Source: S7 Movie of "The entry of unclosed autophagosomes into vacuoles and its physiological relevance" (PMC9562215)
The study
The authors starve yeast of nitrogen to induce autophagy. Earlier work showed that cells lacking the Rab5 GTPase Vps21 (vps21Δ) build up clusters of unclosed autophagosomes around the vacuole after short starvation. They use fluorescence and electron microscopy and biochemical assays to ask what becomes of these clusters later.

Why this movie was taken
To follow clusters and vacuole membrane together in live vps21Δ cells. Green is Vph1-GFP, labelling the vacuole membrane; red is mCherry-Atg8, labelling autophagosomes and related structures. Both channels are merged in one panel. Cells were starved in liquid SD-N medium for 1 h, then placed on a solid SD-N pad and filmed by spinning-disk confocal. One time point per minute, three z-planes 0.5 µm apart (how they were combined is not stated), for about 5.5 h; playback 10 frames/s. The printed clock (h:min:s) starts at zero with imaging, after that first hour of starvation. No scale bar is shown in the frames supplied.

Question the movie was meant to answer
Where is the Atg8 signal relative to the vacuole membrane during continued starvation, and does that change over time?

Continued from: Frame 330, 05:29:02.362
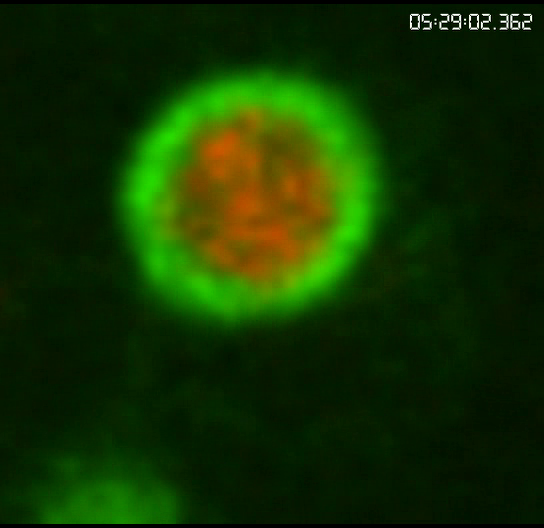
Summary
In starved yeast, autophagosomes normally seal and then fuse with the vacuole. Earlier work showed that without Vps21 they stall unclosed beside it. In this vps21Δ cell, scattered Atg8 structures gathered into a cluster docked at a vacuole by 11 to 16 min. From 18 to 77 min the cluster flexed and spread along the rim, attached but outside, over a stretch of membrane poor in Vph1. An apparent inward spread at 84 min reversed by 94 to 96 min. At 96 min the vacuole appears to have fused with a neighbour: the Vph1 partition between them vanished and the rounded vacuole was larger. Over the next half hour mCherry in the lumen rose about fivefold, Vph1 returned along the contact, and much of the cluster moved inside the outline. Fainter Atg8 still crossed the rim at 141 and 166 min. Little remained outside from 173 min, and by 210 to 230 min a continuous Vph1 ring enclosed the mCherry, which stayed inside until 329 min. Fusion of unclosed autophagosomes with the vacuole is the route best supported by other work, since entry in this mutant needs Ypt7 and Vam3 (PMC10607680). Slow breakdown of the membranes, leaving protease-resistant mCherry, probably explains the lasting lumenal signal.

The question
Yes, the location changes: Atg8 goes from a cluster outside, against the vacuole membrane, to signal within the vacuole. The movie answers this clearly for the start and end positions, but only partly for the mechanism. Frames at 11 to 40 min show docking; 84 min is ambiguous, because a cluster lying over the vacuole would look similar. At 122 min most Atg8 is inside the ring with faint signal still outside, and 137 to 166 min show incomplete uptake. Frames at 210 to 230, 302 and 329 min show mCherry bounded by continuous Vph1. This agrees with population data in which clusters in vps21Δ cells gradually enter vacuoles between 2 and 8 h of starvation (PMC10607680). No Vph1 was seen around the entering mass and no fusion of an autophagosome or pinching-off was resolved, lumenal mCherry cannot distinguish intact Atg8 from fragments, and only one cell was followed.

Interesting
1. Vph1 where the cluster touches the vacuole is only about a fifth of the free-side level from 43 to 69 min and again at 92 to 101 min, recovers to about half by 108 to 114 min, and is even by 220 min. Confidence in the depletion is high, as it is present in the Vph1 signal alone; its cause is uncertain. Raft-like domains exclude Vph1 in nitrogen-starved yeast (PMC5462540), and clusters are known to lie at the nucleus–vacuole junction (PMC11508585), where the dark neighbouring area is probably the nucleus. Test with Nvj1 and a raft-domain marker beside Atg8.

2. Lumenal mCherry starts to rise just after the vacuole fusion at 96 min, while most of the cluster is still at the rim, and nears a plateau relative to Vph1 by about 150 min. Cluster members may enter piecemeal, and fusion may have brought extra membrane or fusion machinery; the timing in one cell could be coincidence. Confidence is high for the lumenal rise, moderate for the vacuole fusion, low for a causal link. Test by following many cells, and by switching off Ypt7 or Vam3 acutely.

3. How unclosed autophagosomes enter is open. In the study's tomograms at 8 h, protease-deficient vps21Δ vacuoles hold round bodies that appear bounded by a single membrane, like those in protease-deficient controls. That fits fusion of the outer membrane; engulfment by infolding should leave additional membranes. Confidence is moderate. Test with correlative tomography of cells fixed as the cluster crosses the rim.

4. A compact patch recurs in the lumen from 236 to 329 min. It may be a slowly degraded autophagic body or a tethered remnant; confidence is low, because it repeatedly leaves focus. Test with full z-stacks, photobleaching recovery, and comparison with atg15Δ or pep4Δ cells.

